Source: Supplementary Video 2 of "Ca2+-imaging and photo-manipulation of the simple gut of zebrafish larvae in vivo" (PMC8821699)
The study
The authors image calcium in the gut of living, anaesthetised, agarose-embedded zebrafish larvae, and use light to stimulate gut cells, to study how muscle and enteric nerve cells move a bolus (an aggregate of digested food).

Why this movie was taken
It extends calcium imaging from circular smooth muscle to other gut cell types. The larva is Tg(hsp70:Gal4); Tg(UAS:GCaMP3), heat-shocked at 6 days post-fertilization and filmed at 8, so scattered cells of various types express the calcium sensor GCaMP3 (green, brighter when calcium rises). The paper takes cells with a round body and long processes as putative enteric neurons, and cells elongated perpendicular to the gut axis as putative circular smooth muscle. Agarose at the anus blocks passage of the bolus. Lateral view, anterior (oral) left, anal side right. Top: fluorescence merged with bright field; bottom: fluorescence alone. Confocal projections of 16 planes; the methods state 12 s intervals for about 8 min, which does not fit the file's 77 frames, so timing is uncertain. Playback is stated as 50 times real time. No scale bar is visible in the frames shown.

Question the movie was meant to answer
Which labelled cells change in calcium, when, and how does this relate to movement of the gut and bolus?

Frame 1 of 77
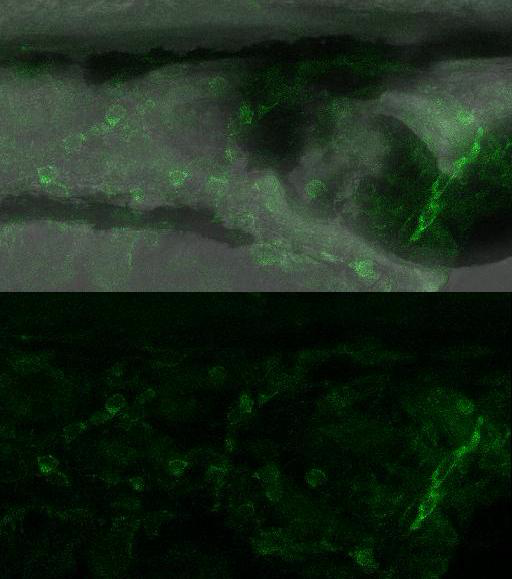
The larval hindgut is a simple tube: epithelium lines the lumen, thin smooth muscle encircles it, and enteric neurons lie along the wall without being grouped into ganglia. In gut generally, a bolus stretches the wall, and enteric circuits excite muscle on its oral side and relax muscle on its anal side. Calcium entering circular muscle activates myosin through calmodulin, so the ring tightens; in neurons, calcium rises with firing. Here agarose blocks the anus, so any contraction works against retained contents, and the test is which cells' calcium changes go with wall or bolus movement.

The mosaic heat shock has left GCaMP3 in scattered cells. Several rounded cells on the oral side show a dim rim around a darker centre, as expected if the sensor is excluded from the nucleus. Some seem to have short extensions, making them candidate neurons, but shape alone does not prove it. Toward the anus, a long, narrow cell, or several end to end, crosses the gut obliquely and is the strongest signal, probably circular muscle. It lies beside a dark, rounded mass that is probably the bolus. One frame cannot separate high calcium from high sensor expression, so this is only a baseline, and contraction cannot yet be judged.

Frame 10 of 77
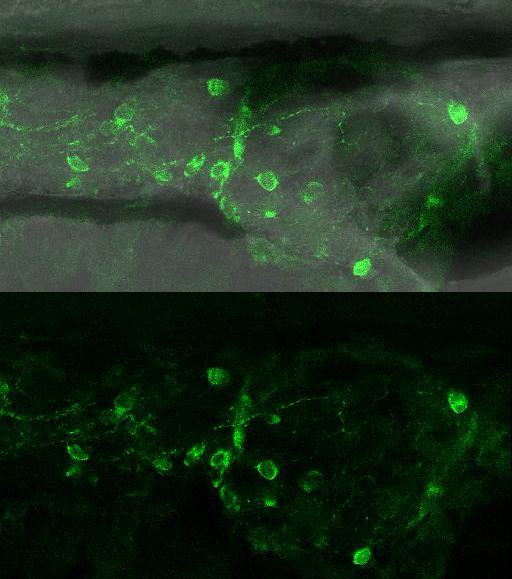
The gut has switched abruptly from a quiet state to coordinated activity. Over most of this interval the rounded cells stayed dim, while the anal elongated cell brightened just before the switch; with position unchanged, this suggests rising calcium in putative circular muscle. One frame later it is dim, and many rounded cells and their fine, beaded processes shine along the wall, as expected if a network of putative enteric neurons is firing. A transverse, muscle-like cell on the oral side of the bolus is also brighter.

The tissue moved at the same step: beside that transverse cell the ventral gut wall is drawn inward by about a twentieth of the gut's depth, and the dark contents have left their oral position and paled. The inward pull fits a tightening oral ring, although only one edge of the gut can be followed, and anal dimming fits peristaltic drive without showing relaxation. Movement may have brought some cells into focus; nevertheless, cells over the bolus brightened near their old positions while one neighbour stayed dim, favouring selective calcium rises. Sampling is too coarse to tell whether neurons triggered the movement or responded to stretch.

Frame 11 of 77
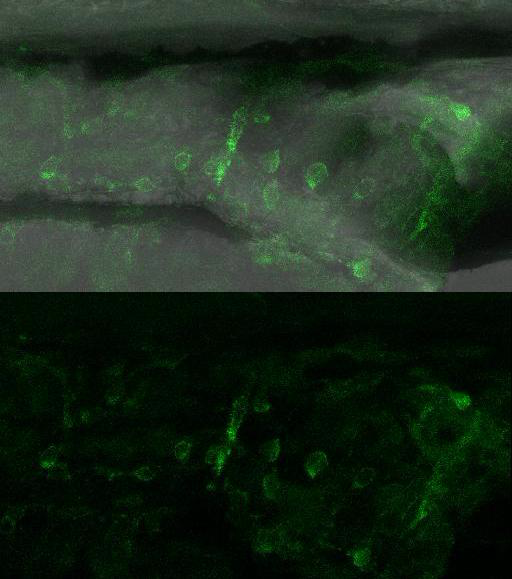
The neuronal burst subsides within one frame while the putative muscle signal persists, so GCaMP3 activity now favours the contractile layer. Most rounded cells have dimmed to faint rims and their beaded processes have almost vanished, as expected if firing has stopped and calcium is being cleared. The transverse cell on the oral side of the bolus stays bright, though less than at the burst, while the anal elongated cell remains weak.

The wall is still displaced. The rounded cells over the bolus keep their places along the gut and are lifted dorsally by about a cell width, while a faint ring-shaped cell has become visible on their anal side. The dark contents remain out of their oral resting place and the ventral wall is still partly drawn inward. This fits propulsion by oral muscle against the plug, with muscle calcium and force probably outlasting a short neural command. Cells near the anus and along the ventral edge dimmed strongly although they barely moved, which favours a real fall in calcium over loss of focus.

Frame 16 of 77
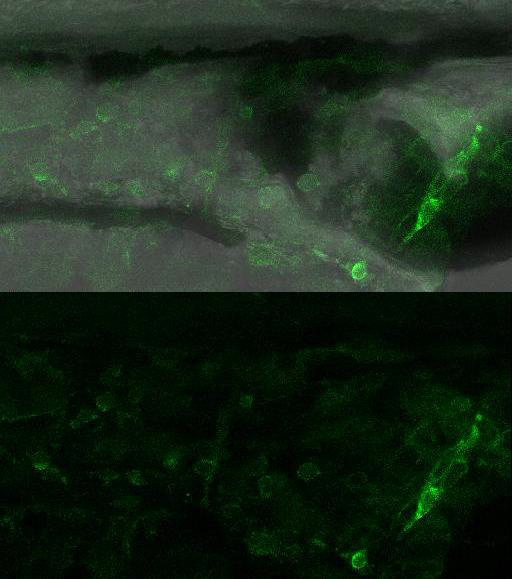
The hindgut goes through a second neural burst and movement cycle, then recoils, leaving calcium highest in the putative anal circular muscle. After the first episode the dark contents returned orally and most cells quieted. Rounded cells and fine processes then flared together for one frame as the tissue shifted again, and the putative oral muscle cell stayed only moderately bright in the next. The contents have since moved back, so the propulsion I inferred earlier was a reversible displacement, not net transit, as expected with a blocked outlet.

The anal elongated cells stayed weak through the burst, then brightened strongly after the return and remain bright. In the previous recoil, with the gut in nearly the same posture, they were dim, which favours a real calcium rise over refocusing. Release from neural inhibition or stretch could cause this; neither is tested here. One ventral rounded cell rebrightens almost in place while most others stay dim, so it is not simply following the network burst.

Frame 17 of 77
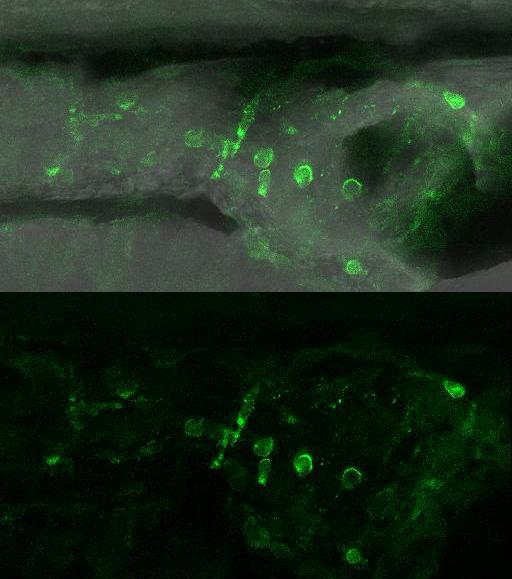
The hindgut enters a third drive toward the blocked anus, with calcium signal again switching from the anal elongated cells to the oral side of the bolus. The dark oral mass clears from its former place and reappears under the dorsal arch near the anus, while a transverse putative muscle cell brightens just oral to the cells over the contents. There the ventral wall is pulled inward by about a tenth of the gut's depth and oral rounded cells are carried inward and anally by one to two cell widths, the clearest sign so far that an oral ring tightens. The rounded cells over the contents brighten but hardly move along the gut. The anal elongated cells fade to faint streaks. This repeated reversal fits oral excitation with anal relaxation, though movement out of focus could explain part of the fading, and one frame step cannot show which came first.

The strongest rise is around the oral side of the bolus and in one rounded cell near the anal dorsal wall, while most farther oral cells rise less. The ventral cell, nearly stationary, is already dimming after brightening one frame earlier, so the response is not uniform. I called the earlier flares neural too freely: several of these rounded cells show no clear long process and could be another gut cell type, perhaps epithelial, responding to stretch.

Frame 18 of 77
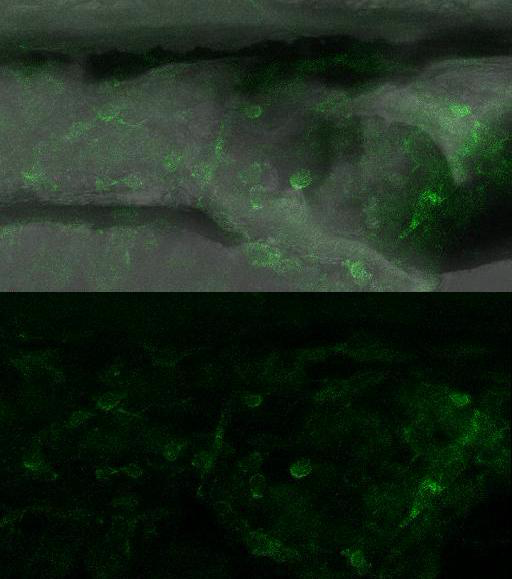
The third drive is already giving way to recoil, and calcium shifts back from the oral side of the bolus to the putative anal circular muscle. The transverse oral cell fades and moves about a cell width orally with its oral neighbours, the ventral wall settles outward, and the dark contents spread back orally, as expected if oral muscle relaxes and pressure behind the plug pushes the contents back.

Most rounded cells dim to faint outlines, although one over the contents remains fairly bright; it holds its place, so it is probably the cell that flared in the drive, now fading, while its ring-shaped anal neighbour has gone from view. The anal dorsal cell also dims while barely moving, which favours falling calcium, though the blurred tissue means focus may contribute.

An anal elongated cell begins to brighten as the contents return, sooner than in the previous cycle, when the clear rise followed the return. Anal tightening could help push the contents orally, or the muscle could be responding to returning stretch or the end of inhibition. One frame step cannot separate these, and narrowing of the anal ring is not visible.

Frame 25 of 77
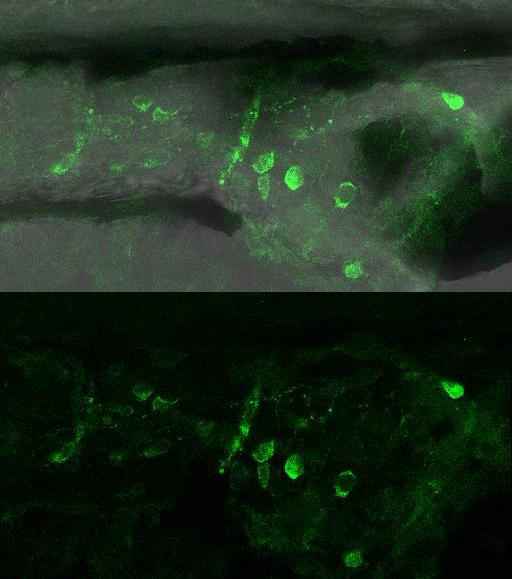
The hindgut recoils fully, rests for several frames, then fires a fourth drive toward the blocked anus. An anal elongated cell peaks as the contents settle orally, then dims gradually while holding its place, so this decline is probably real calcium clearance from putative circular muscle. Because it had mostly decayed before the drive, its final loss need not mean active inhibition and could partly reflect movement.

Just before the drive, with the contents still oral, the ventral rounded cell and a fine process beside it brighten, and the oral transverse cell rises slightly. One frame later the contents lie anally, and that muscle-like cell, several rounded cells, beaded processes and the anal dorsal cell flare together. The ventral wall beside the oral transverse cell is again drawn inward by about a tenth of the gut's depth, as in the third drive, consistent with the same ring tightening.

I earlier read the ventral cell as merely out of step; it brightened before the third drive too, so it may lead. That suggests, from only two cycles, early neural activity, though undetected local stretch could excite it.

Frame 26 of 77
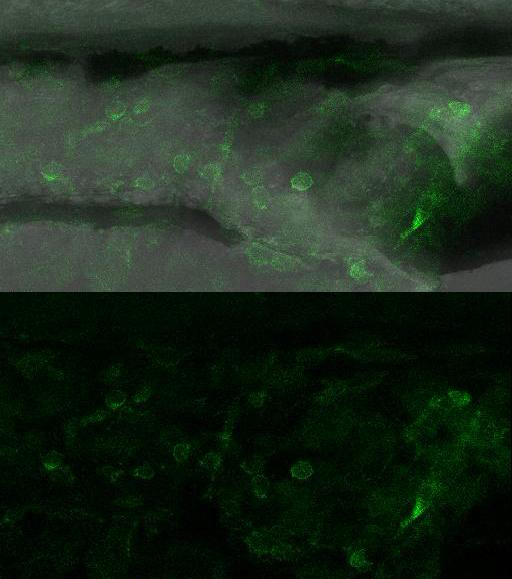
The fourth drive collapses within one frame, and the system hands over again: the oral burst ends while calcium rises in a putative anal circular muscle cell. The oral transverse cell fades and slips about a cell width orally with its neighbours, the beaded processes vanish, and the dark contents spread back orally, as expected if driving muscle relaxes and pressure behind the plug returns them. The anal dorsal cell dims sharply while barely moving, which supports a real calcium fall. The ventral cell, which brightened before the drive, is also back near its resting level.

The anal elongated cell sharpens and brightens during the return, as in the third cycle, while the contents are still on their way. A blurred streak already lay there, so refocusing may contribute. The pale wedge of dorsal wall between the contents and the anal end, thinned and lifted during the drive, is regaining its resting shape. Anal contraction could help form it and push the contents orally, but because the wedge is also there when the gut rests, passive recoil explains it as well.

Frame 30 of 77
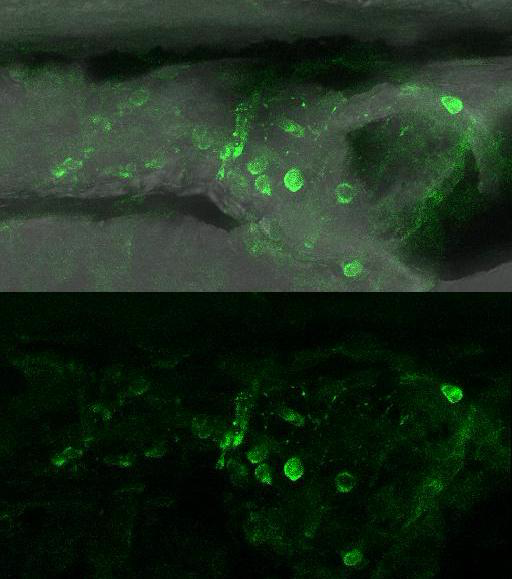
The hindgut completes its recoil, pauses briefly and launches a fifth drive. The putative anal circular muscle reaches peak calcium once the contents have settled orally, then dims over two frames while holding its place, so muscle calcium clears more slowly than the one-frame neural flares. At that peak, a branched, axon-like process far orally flashes while most cell bodies stay dim. Neurons are therefore active during recoil too, though whether this one acts on the anal muscle is unknown.

The ventral cell and its small neighbour brighten before the drive, now for a third cycle, strengthening the case for an early neural signal; a fibre in the far oral region also faintly reappears. One frame later the contents lie anally as the oral transverse cell, anal dorsal cell, beaded processes and rounded cells flare. One rounded cell fills with signal while its anal neighbour remains a ring, so recruitment is selective.

The anal elongated cell drops to a blurred streak, partly through movement. The wall fold opens as the contents arrive, consistent with anal relaxation or passive stretching.

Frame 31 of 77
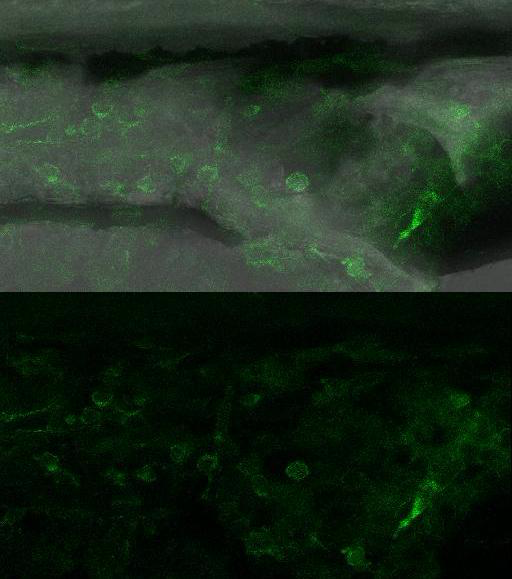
The fifth drive ends within one frame, and calcium again passes from the oral side of the bolus to the putative anal circular muscle. The oral transverse cell fades and slips orally, the beaded processes vanish, the ventral wall settles outward and the dark contents spread back orally, as expected if driving muscle relaxes against a blocked outlet. The anal dorsal cell dims far more than its small shift would explain, supporting a real calcium fall.

One rounded cell over the contents remains visible; it lies where the brightly filled cell lay in the drive, so it is probably that cell, now dimmed to an outline, and its ring-shaped anal neighbour has faded from view. This in-place dimming favours a real fall in calcium.

The anal elongated cell condenses from a blurred streak into a bright spindle as the dorsal wall fold regains its resting shape. This recurring pairing fits anal tightening, but refocusing and passive recoil remain possible. Thin far-oral fibres also appear, consistent with recoil-phase neural activity, unless movement brought them into view.

The ventral cell dims but now shows short projections, and its small neighbour extends a process toward it, strengthening the case that they are neurons.

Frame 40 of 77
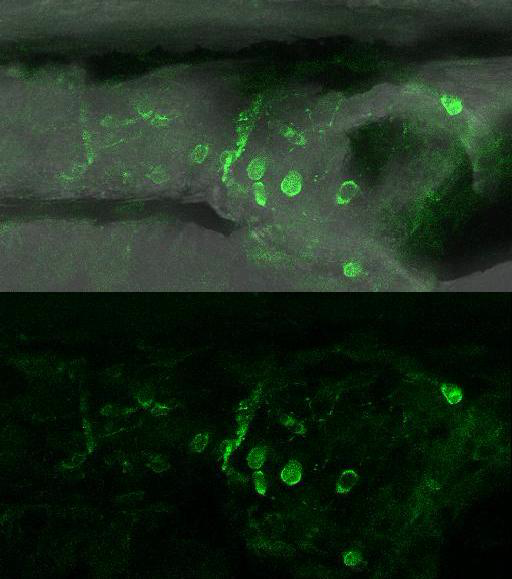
The hindgut recoils, rests for several frames, then launches a sixth drive, again preceded by the ventral cell. As the contents settle orally, the putative anal circular muscle peaks along a longer stretch, briefly looks shorter and thicker with a faint parallel strand beside it, then lengthens and dims. That could be a local contraction, but a changing focal plane could look the same.

While the contents are still oral, the ventral cell brightens almost in place, with a faint fibre running orally. This fourth cycle strengthens its candidacy as an early neuron, without proving that it triggers the drive.

One frame later the contents lie anally and the oral transverse cell, rounded cells, beaded processes and anal dorsal cell flare together. A second transverse strand also appears farther orally, so muscle activation probably spans more than one ring. The anal elongated cell, still clearly visible just before, almost vanishes; here its loss coincides with the drive, which fits descending inhibition better than the fourth cycle did, though movement still confounds it.

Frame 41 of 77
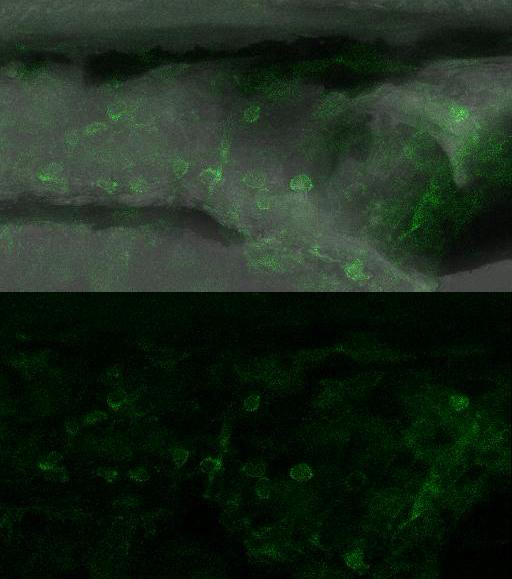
The sixth drive collapses within one frame, but this time the putative anal circular muscle does not take over. The oral transverse cell fades to a thin strand and slips orally, the second strand farther orally is lost, and the beaded processes vanish as the dark contents spread back. This fits oral muscle relaxing across more than one ring, with pressure behind the plug returning the contents.

The brightly filled rounded cell over the contents dims to an outline almost in place, while its ring-shaped anal neighbour fades nearly from view. The anal dorsal cell dims strongly with only a small shift.

The anal elongated cell is faintly outlined beside the returning dorsal fold but is no brighter than at full displacement, whereas in the fourth and fifth cycles it had clearly risen at this stage. Recoil and restored wall position are therefore not enough to raise its calcium at once. The ventral cell dims, yet its small neighbour and their linking process stay visible, again suggesting neurons, although a better focal plane could also reveal them.

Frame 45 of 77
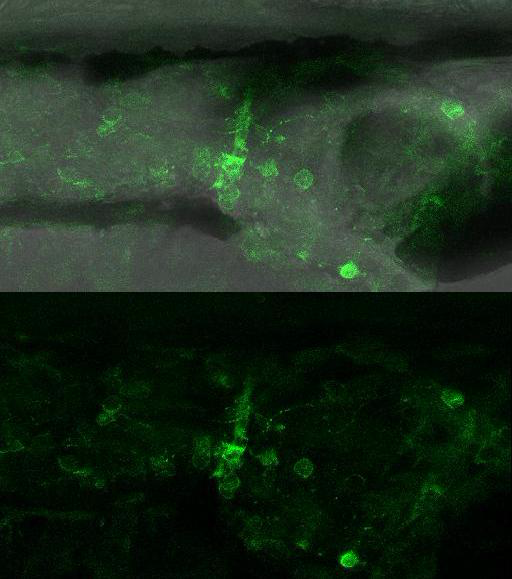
The hindgut recoils fully, then launches a seventh drive after a shorter rest than the last, so the rhythm is irregular. This time the putative anal circular muscle stays weak while the contents sit orally, well below its peaks after the third, fourth and fifth drives, although a faint parallel strand beside the main spindle suggests that at least two muscle cells are present. Its calcium rebound is therefore not an obligatory consequence of recoil, and the next drive does not need it.

Because the spindle was already dim, its spread into a faint, hooked patch at the drive says little about descending inhibition. The oral transverse cell goes from nearly invisible to a thick, bright band beside an equally bright rounded cell, the strongest sign yet of oral muscle activation, as the ventral wall is drawn inward and the contents leave their oral place. Beaded processes and the anal dorsal cell also flare.

The ventral cell flares intensely almost in place, without a clear rise in the preceding frame. The drive looks caught at an early stage, with rounded cells over the contents still near rest and the wall less displaced than in the sixth drive, so this does not count against early activation; any lead was shorter than one frame. Several rounded cells rise only modestly, so recruitment remains selective.

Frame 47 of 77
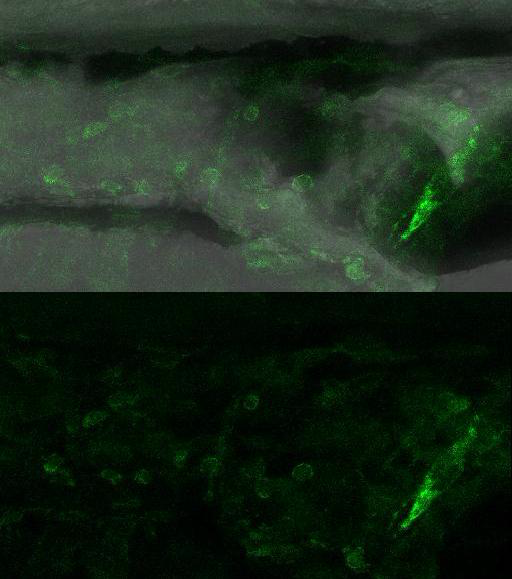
The hindgut completes its seventh drive and then recoils within a single frame. In the first step the contents still lie anally, even slightly farther than at the burst, although the ventral wall is already settling outward beside the oral muscle. The putative anal circular muscle is only a diffuse streak. One frame later the contents are back orally, the dorsal fold has its resting shape, and the anal muscle shows as a bright spindle with a thin parallel strand. Calcium rise and return therefore fall within the same frame step: elastic recoil, trapped pressure or anal tightening could each have started the movement, and poor focus may have hidden an earlier rise.

The oral transverse cell dims in stages, keeping a bright segment while the contents are most anal and then fading to a faint strand. In that intermediate frame a second transverse strand and a branched, neuron-like cell brighten farther orally, then both subside, so oral activity outlasts the burst and may spread orally. The anal dorsal cell also stays bright before dimming, whereas the ventral cell falls at once, so cells leave the burst at different times.

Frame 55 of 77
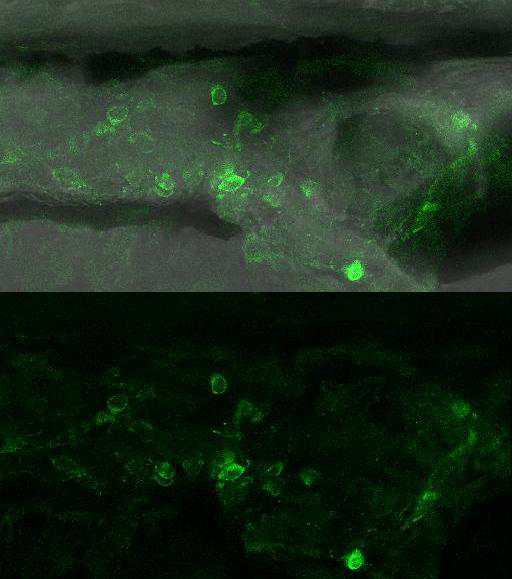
The hindgut rests longer than after the sixth drive, then fires an eighth drive toward the blocked anus. Putative anal circular muscle decays over several frames, then flares again in its ventral part while the contents stay oral and no drive occurs. This brief rise, outlining a darker centre that is probably the nucleus, suggests a local calcium transient independent of gross recoil, so bulk stretch cannot be its only trigger, though a small focal shift could add to it. Soon after recoil, far-oral fibres also flash, again suggesting neural activity between drives.

At the drive, the contents leave their oral place for the anal side, the dorsal fold lifts, the ventral wall is drawn slightly inward, and rounded cells and processes brighten, with the anal dorsal cell rising only modestly. The ventral cell flares intensely almost in place, with no clear rise just before. As in the seventh drive, the gut is caught before the rounded cells over the contents have moved much, so the ventral cell is again active early, with any lead shorter than one frame. The oral transverse cell forms no thick band this time, so muscle recruitment varies, comes later, or that cell left focus. The anal muscle, already dim, persists as patches, giving little support for strong descending inhibition here.

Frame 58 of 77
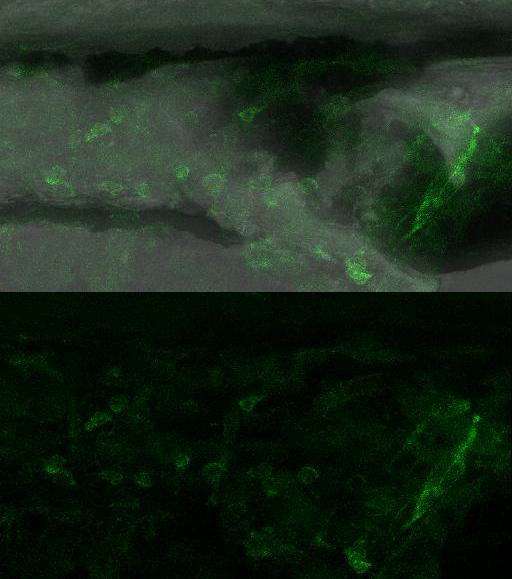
The hindgut completes its eighth drive in sequence: rounded cells, then oral muscle, with little rebound in the putative anal circular muscle. As the ventral cell and many oral rounded cells fall from their flare, the oral transverse cell swells into a thick, bright band while the contents reach their most anal position. Farther orally, a second transverse strand and a beaded, axon-like process brighten too. The oral muscle was therefore probably late, not poorly recruited, consistent with neural activity preceding muscle calcium, although focus could still contribute.

The anal dorsal cell also peaks in this phase, beside a short elongated cell lying oral to the usual anal spindle, perhaps another muscle ring or the same cell displaced. One frame later the contents have moved well orally, the dorsal fold projects, and nearly all these signals fade. The anal spindle is faint during that return and brightens only moderately after it, far less than after the seventh drive. Here the return evidently did not need a strong anal calcium rise, and recoil alone does not ensure one. With the contents back in place, the ventral and anal dorsal cells also rise slightly.

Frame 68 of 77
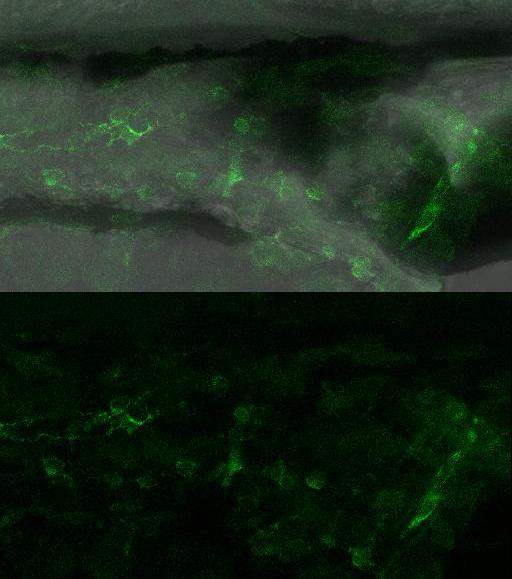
The hindgut now shows calcium activity without a full drive: the contents stay oral and the dorsal fold stays closed, so neither muscle nor nerve signals require gross displacement. After the last recoil, the oral transverse muscle-like cell briefly rebrightens, followed by a rounded cell dorsal to the contents, while the anal dorsal cell stays near rest and nothing moves far. This is probably oral excitation too weak to push contents against the plug.

The putative anal circular muscle, weak since the drive, then rises to a strong peak almost in place, as a small neighbour lights up beside it. Coming several frames after the contents returned, this rise supports local or neural triggering rather than recoil stretch alone, though focus could contribute.

Now a far-oral cell that had been dim flares with branches and a long beaded process, the best neuron candidate yet, and the oral transverse cell rebrightens. The anal muscle has dimmed meanwhile. With so little displacement, this fits oral excitation paired with descending inhibition, perhaps before a drive, but simple calcium decay remains possible.

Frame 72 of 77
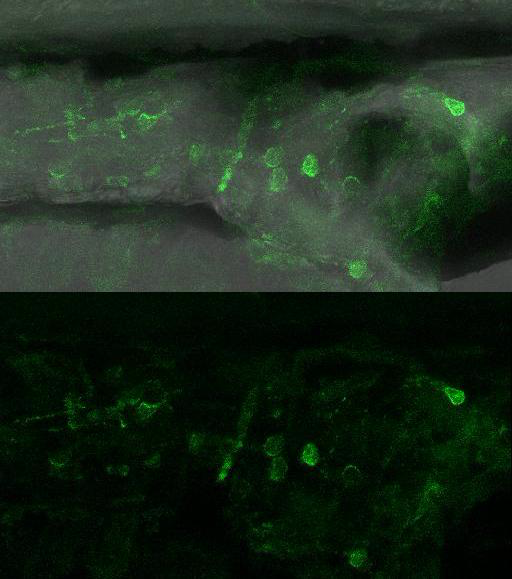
The hindgut launches its ninth drive, this time caught in stages. The far-oral neuron-like cell falls quiet within a frame and the contents stay oral, so its flare was not an immediate drive command. The anal spindle then rebrightens, making the sustained descending inhibition I suggested last time unlikely.

The oral transverse cell brightens moderately along its length before clear movement. As the contents begin to shift anally, the ventral cell flares intensely almost in place, with a fine process running orally, while most rounded cells remain modest and the anal spindle stays bright. One frame later, the contents fill the anal end, the dorsal fold opens into an arch, and the oral transverse cell, selected rounded cells, far-oral processes and anal dorsal cell flare.

The ventral cell is already falling by then. It has now flared either just before movement or in its first frame in every drive, and has dropped from that peak, or risen no further, by full displacement, which makes it a consistent early responder, although early stretch could excite it. The anal spindle fades only at full displacement, so its loss probably does not initiate this drive; inhibition or defocus could explain it.

